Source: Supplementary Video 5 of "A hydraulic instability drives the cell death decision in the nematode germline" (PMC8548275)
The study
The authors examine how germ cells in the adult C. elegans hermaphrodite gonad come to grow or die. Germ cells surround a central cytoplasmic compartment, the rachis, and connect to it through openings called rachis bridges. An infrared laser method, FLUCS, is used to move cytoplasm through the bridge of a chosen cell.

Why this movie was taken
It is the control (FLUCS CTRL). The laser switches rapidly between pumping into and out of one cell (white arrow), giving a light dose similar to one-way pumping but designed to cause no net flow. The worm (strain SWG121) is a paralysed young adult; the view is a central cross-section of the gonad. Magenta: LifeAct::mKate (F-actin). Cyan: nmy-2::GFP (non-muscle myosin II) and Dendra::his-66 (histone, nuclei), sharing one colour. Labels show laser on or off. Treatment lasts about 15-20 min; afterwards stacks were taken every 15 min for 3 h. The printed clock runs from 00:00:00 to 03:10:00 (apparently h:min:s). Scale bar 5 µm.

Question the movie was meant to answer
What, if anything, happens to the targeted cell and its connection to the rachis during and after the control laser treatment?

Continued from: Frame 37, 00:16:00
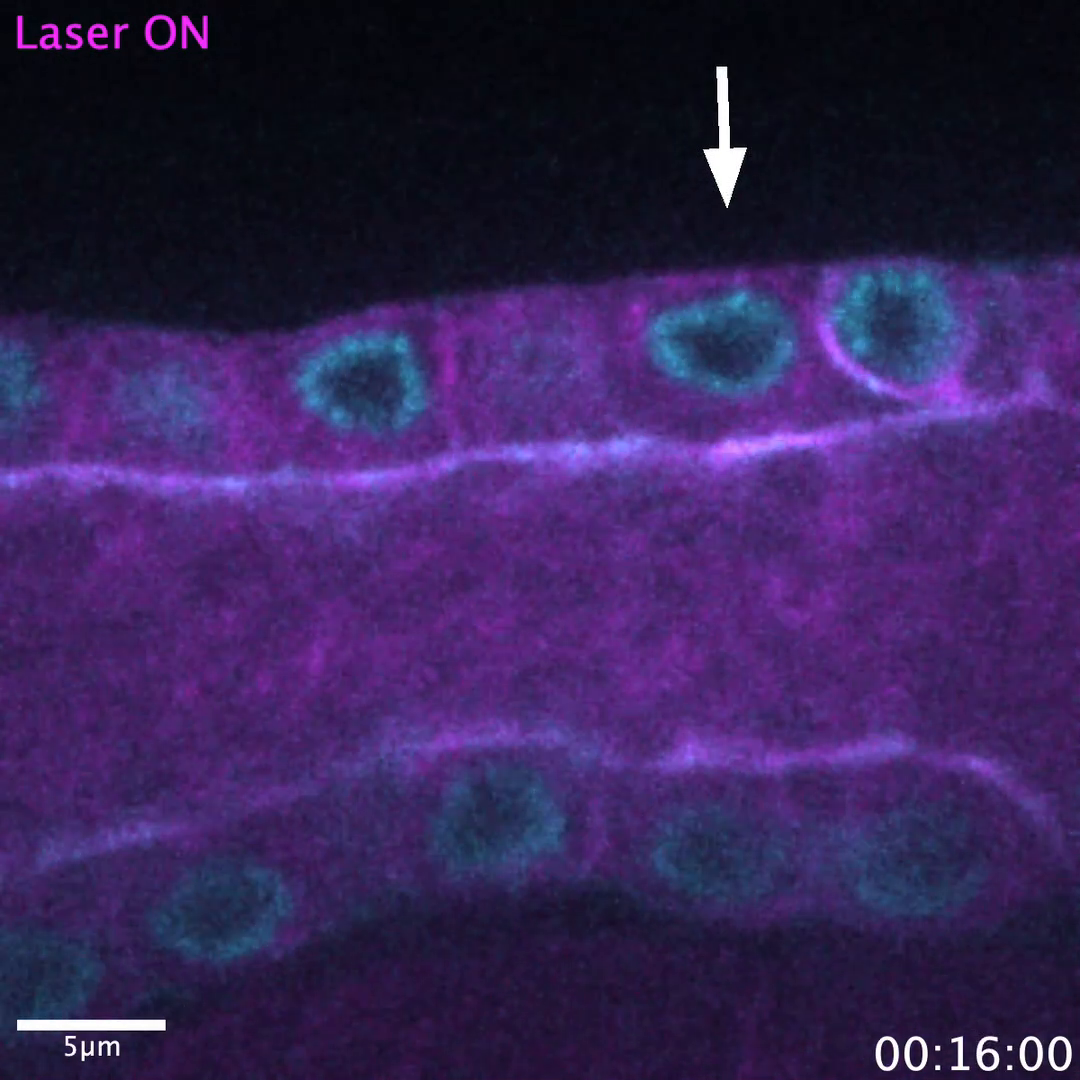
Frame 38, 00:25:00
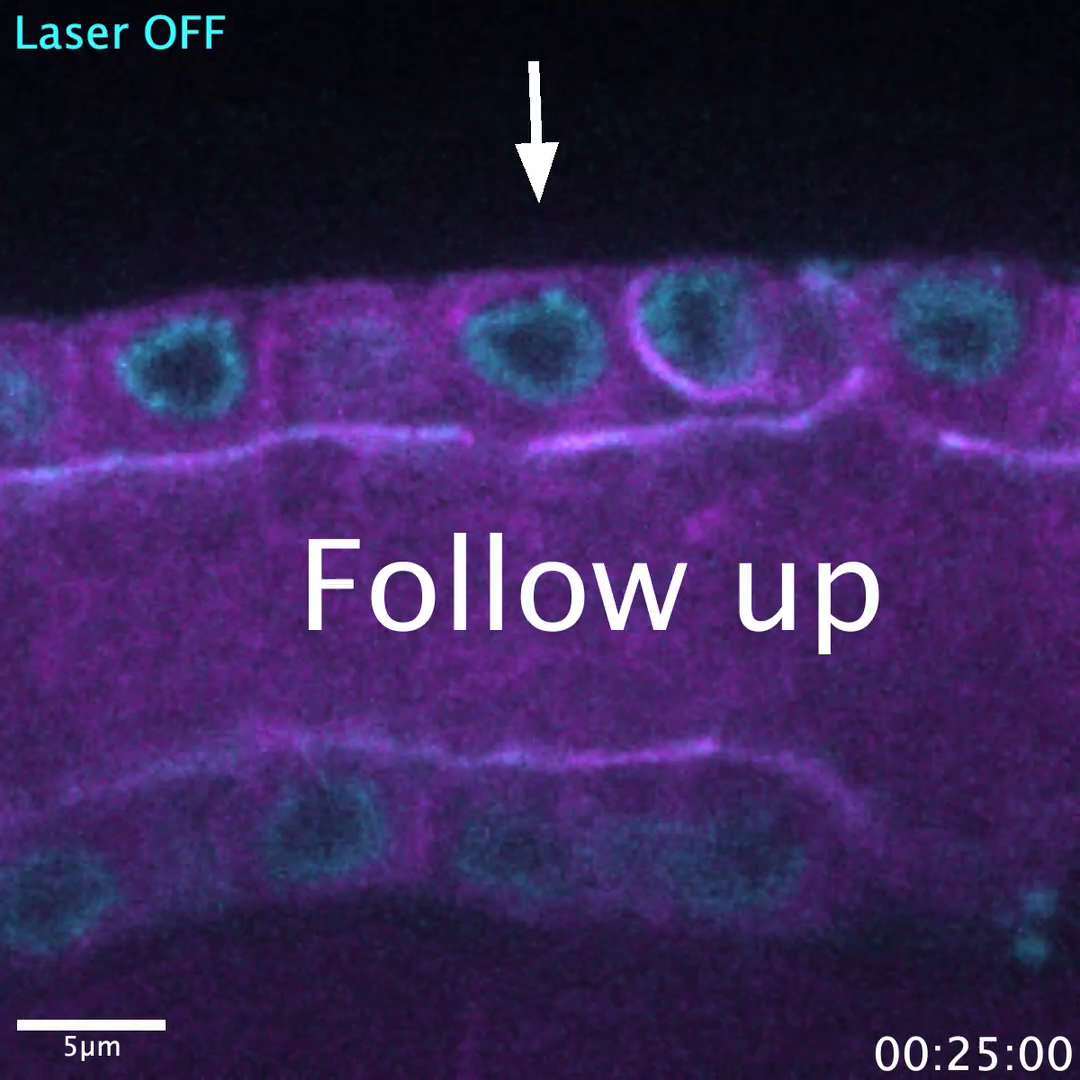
The targeted cell keeps an open connection to the rachis after the laser is switched off. Its bridge is a clean gap of about 2-2.4 µm between sharp actomyosin lips, much the same width as from 9 to 16 minutes, and the diffuse F-actin that lay in it during pumping is gone. The rim has therefore neither gone on closing nor reopened to its initial 3.5 µm. Either the first few minutes brought a small, lasting tightening, or the section simply no longer passes through the widest part of the bridge; follow-up imaging may use a slightly different plane, and both cell rows sit about 6 µm along, consistent with repositioning. The nucleus keeps its size and chromatin ring, with no visible condensation or cell shrinkage.

In the neighbour, a dark space again separates the actomyosin cup from the rachis lining, which runs unbroken beneath it. This revives the case for partial or complete cellularisation, although a bridge outside this plane remains possible. The next cell beyond opens to the rachis through a gap of roughly 2.7 µm, so loss of connection is not general here.

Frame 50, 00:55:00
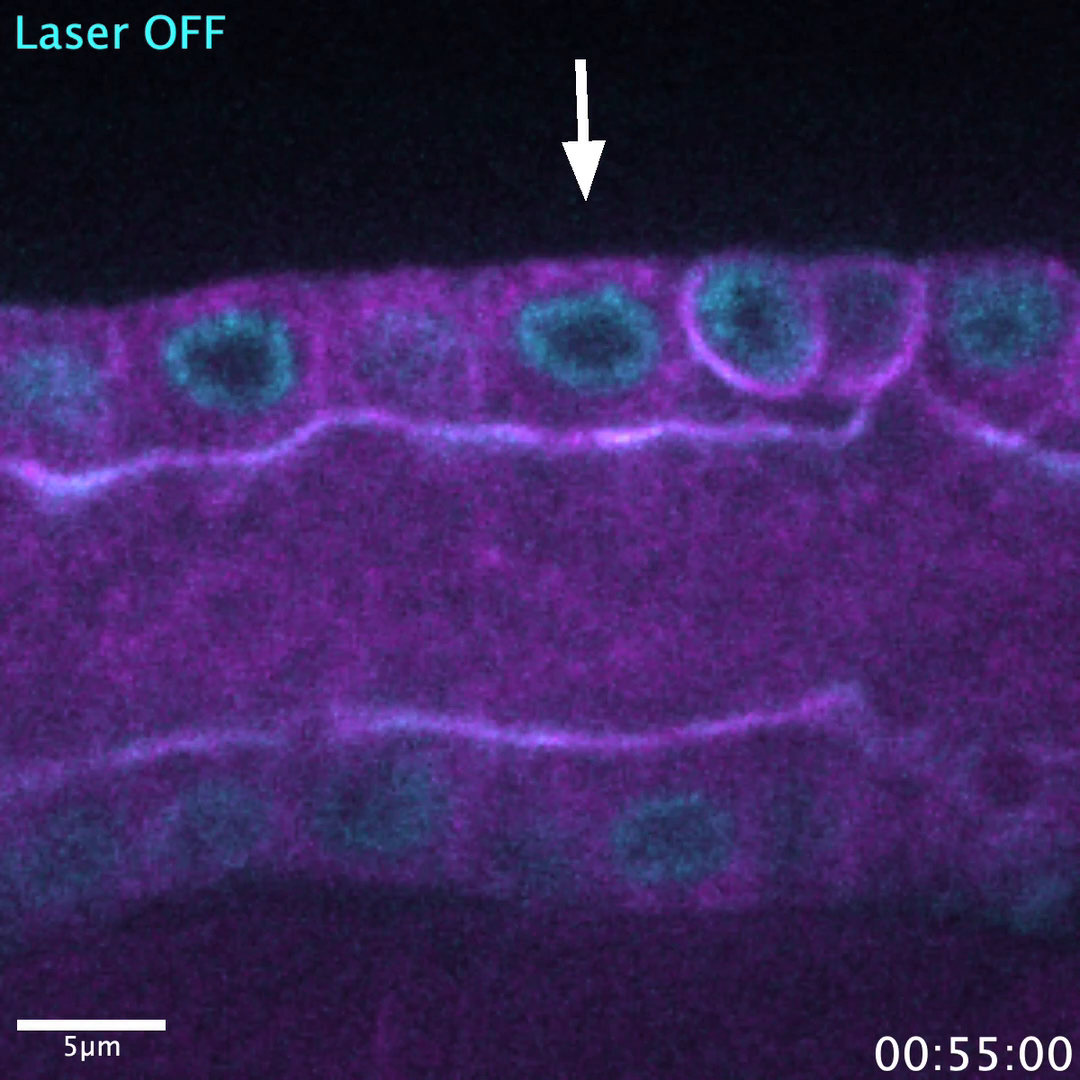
The targeted cell's bridge is being bridged by F-actin in this section, but not by myosin. By 40 minutes a weak F-actin line crosses the 2 µm gap, and by 55 minutes F-actin is almost continuous beneath the cell. NMY-2, however, still leaves a dim stretch of about 2 µm at the same place, beside a bright F-actin and NMY-2 patch that forms one lip. A rim pulled shut by myosin should bring NMY-2 into the opening, so closure is not shown. Actin assembling across a narrow bridge, or a section grazing the rim, would both look like this. The surrounding nuclei barely changed between 25 and 40 minutes, so a large plane shift does not easily explain the first step, but a small tilt could hide part of an opening this narrow, and nuclei across the rachis do change by 55 minutes. The cell has not clearly shrunk, and its chromatin ring persists.

The neighbour's cup now almost encircles its nucleus above a dark space and unbroken lining, strengthening the case for cellularisation. Beyond it, F-actin outlines another small rounded compartment with little histone signal, perhaps a cell cut off-centre.

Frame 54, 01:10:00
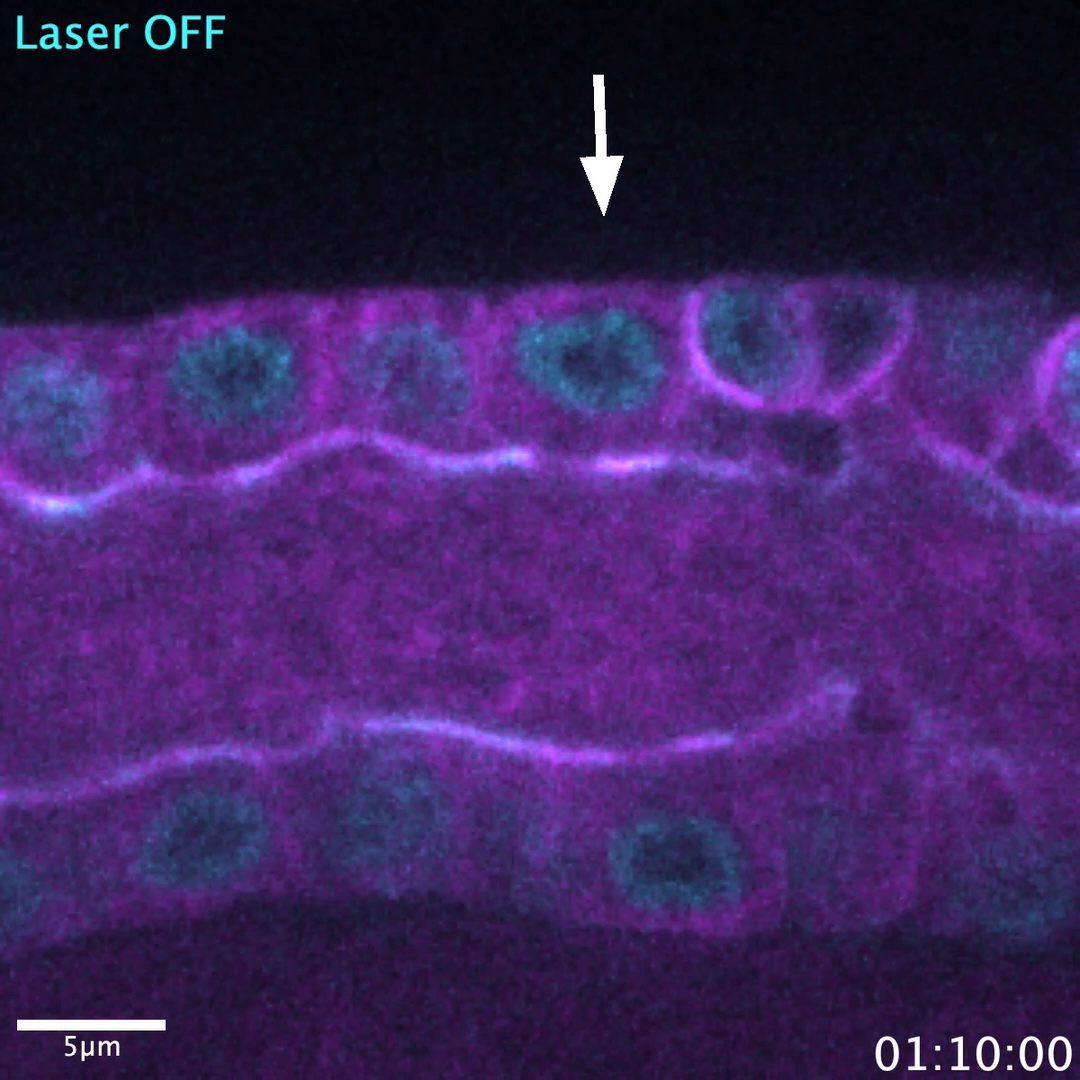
The targeted cell still has a bridge: the rachis lining beneath it now stops at a clean gap of about 2.2 µm in both F-actin and NMY-2, much as at 25 minutes. The bright F-actin and NMY-2 patch persists as one lip, and the opening lies where NMY-2 was dimmest at 55 minutes. The F-actin that crossed it then was probably a section grazing the rim. A partly closed rim could in principle have reopened, but nuclei across the rachis have also changed in sharpness, favouring a plane shift. The cell's nucleus keeps its size of roughly 5 µm and its chromatin ring, with no sign of shrinkage or death 50 minutes or so after treatment.

The neighbour keeps its actomyosin cup, though its histone signal is dimmer in this plane. The unlabelled space beneath it looks larger, about 2 µm across at its darkest, and the lining there has faded. It may be an extracellular gap left as cells round up, or a vacuole. Farther along, another actomyosin-bounded cell enters view, so rounded cells are not unique to the laser site.

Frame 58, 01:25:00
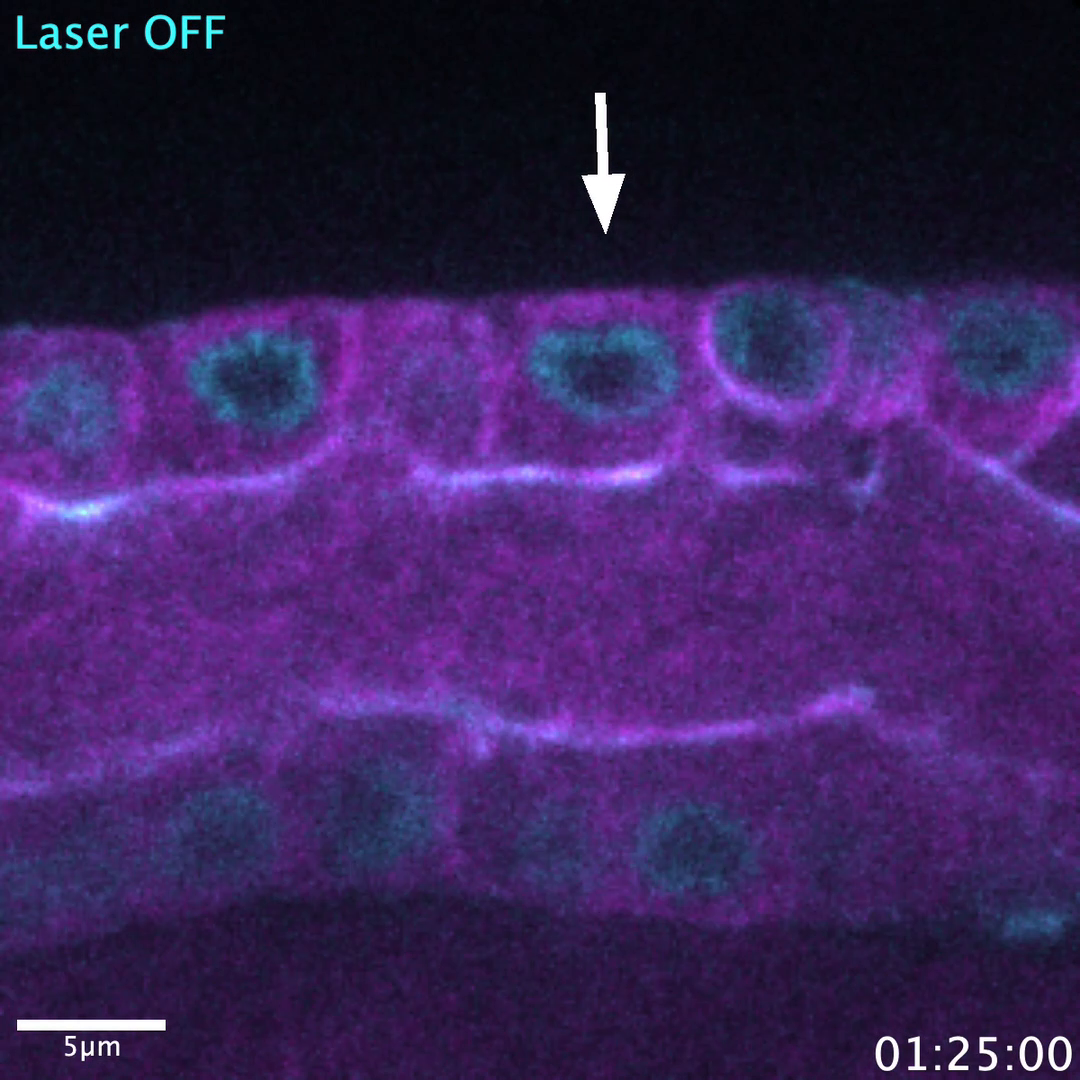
The targeted cell survives more than an hour after treatment, but its bridge is again partly spanned in this section. The 2 µm gap now holds a dimmer F-actin and NMY-2 stretch between two brighter ones, and the lining curves up into the cell's side wall. The break of about 1.8 µm just beyond that wall seems to lead beneath the neighbour rather than into the targeted cell.

Closure of the rim is possible, but the untreated cell on the other side has gained a gap of roughly 2.5 µm as its nucleus faded from view, so a shifted plane is the simpler reading. The chromatin ring persists in a nucleus still about 5 µm wide, with no condensation or clear shrinkage.

The rachis beside the cell narrows from about 10 to 8.8 µm in these 15 minutes, while the cell stays about 6.2 µm tall. More tension in its actomyosin lining could draw it in, though a plane farther from the gonad's axis would also shorten it.

The neighbour's cup surrounds more of its nucleus, and a lining segment reappears beneath it, supporting partial or complete cellularisation. The rounded compartment beside it now shows faint histone signal, as expected for a cell previously cut off-centre.

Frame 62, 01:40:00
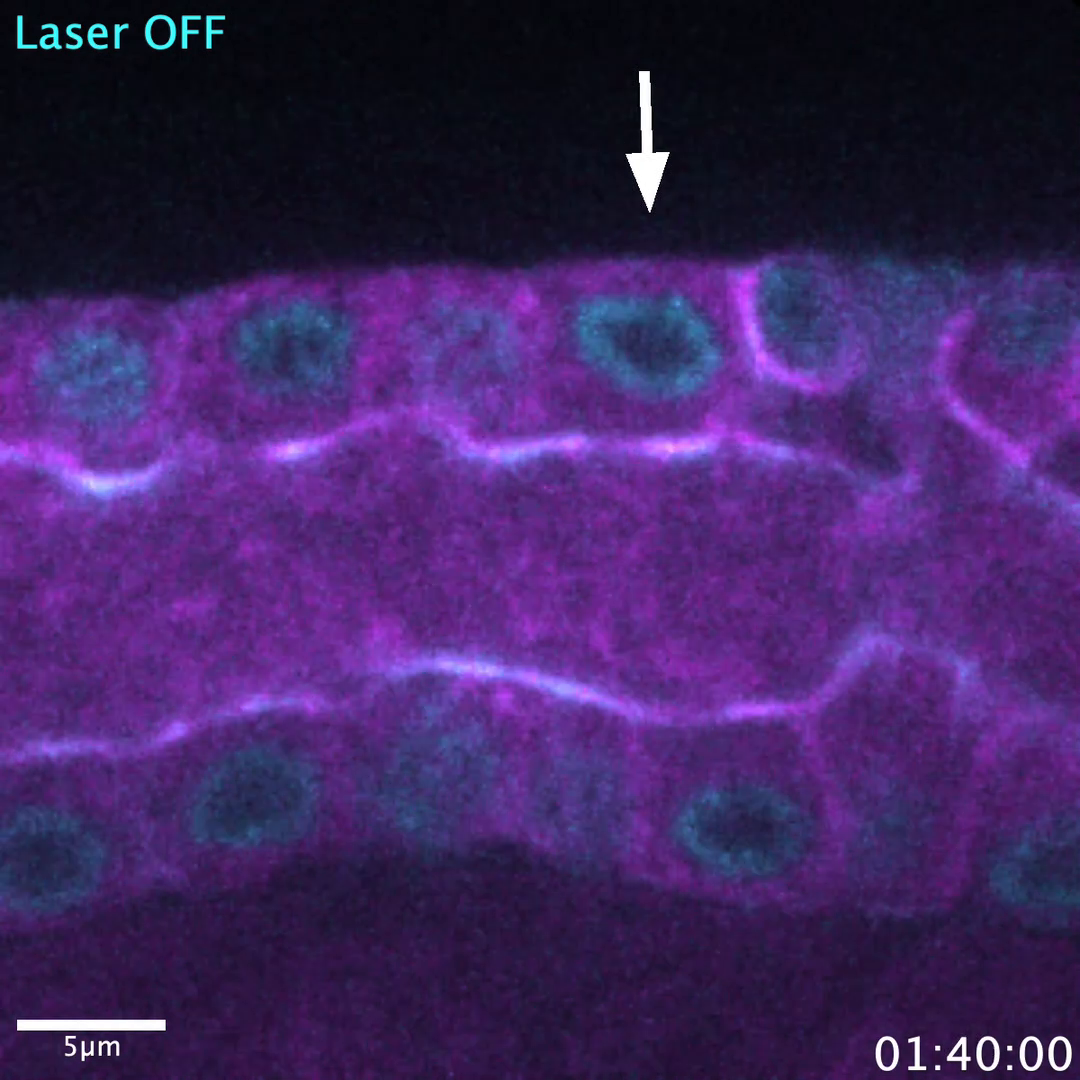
The targeted cell stays alive and keeps its size about 80 minutes after pumping, but whether its bridge is open remains unresolved. The lining beneath it still has a dimmer stretch, roughly 1.5-2 µm wide, between two brighter actomyosin segments. This could be a narrow bridge whose rim is grazed by the section, or a closed or nearly closed rim. The cell is still about 6 µm tall, and its chromatin ring persists without condensation.

Untreated cells argue for sectioning: the adjacent gap seen at 85 minutes is now spanned by lining as that cell's nucleus reappears faintly, while an opening of about 3 µm appears farther along. Across the rachis, an actomyosin-outlined cell bulging into the core has also entered view.

The neighbour's cup is strong only beside the targeted cell and at its base, and its nucleus looks smaller and dimmer. It may be shrinking, but an off-centre cut is as likely. Beneath it, the dark space has widened above now-continuous lining, consistent with cellularisation.

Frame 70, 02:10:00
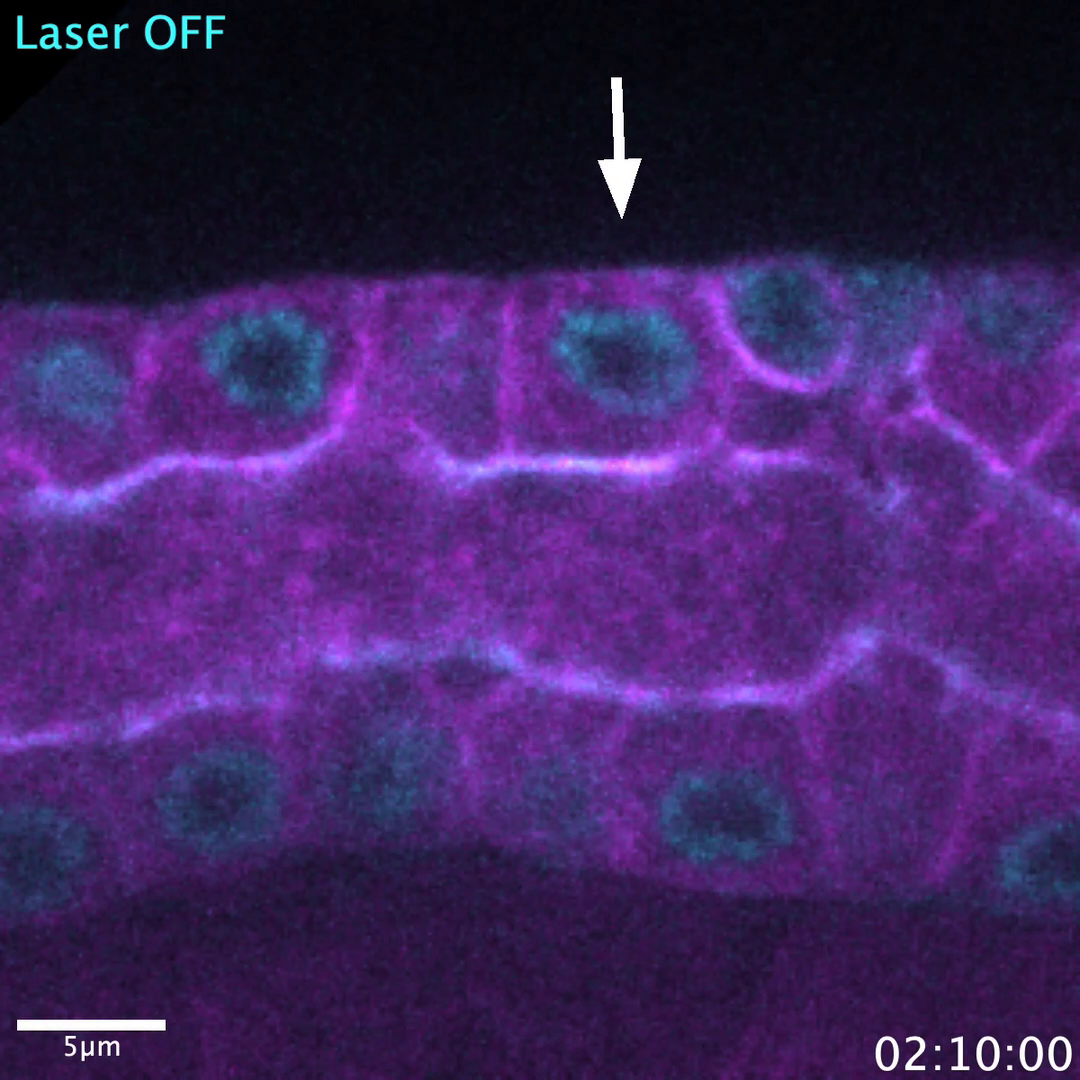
The targeted cell looks sealed from the rachis in this section but shows no sign of dying about 110 minutes after pumping. The dimmer stretch beneath it persists at 01:55, though less marked in NMY-2, and by 02:10 bright F-actin and NMY-2 run evenly across that site, then fade and bend up into the side wall. The narrow break there lies at the border with the neighbour, so it is not clearly a bridge. For the first time myosin as well as F-actin fills the old opening, as a slowly closing rim would require. Yet the untreated cell two positions away also loses its gap by 02:10 as its nucleus sharpens, while the cell between them gains an opening of about 2 µm, so a tilted or shifted section remains likely.

The rachis narrows from about 9 to 7.7 µm as the targeted cell grows from 6 to 6.6 µm tall, and cells across the rachis deepen slightly. In other work, excess actomyosin contractility gives taller germ cells, smaller bridges and a narrower rachis (PMC6224597), so rising lining tension may be acting on many cells at once. The targeted cell keeps an uncondensed chromatin ring.

The neighbour's nucleus, dim at 01:55, again fills its cup at its earlier width, so my suggestion at 01:40 that it might be shrinking is weakened, although its histone ring is fainter than an hour ago. The dark space and broken lining beneath leave its cellularisation unresolved.

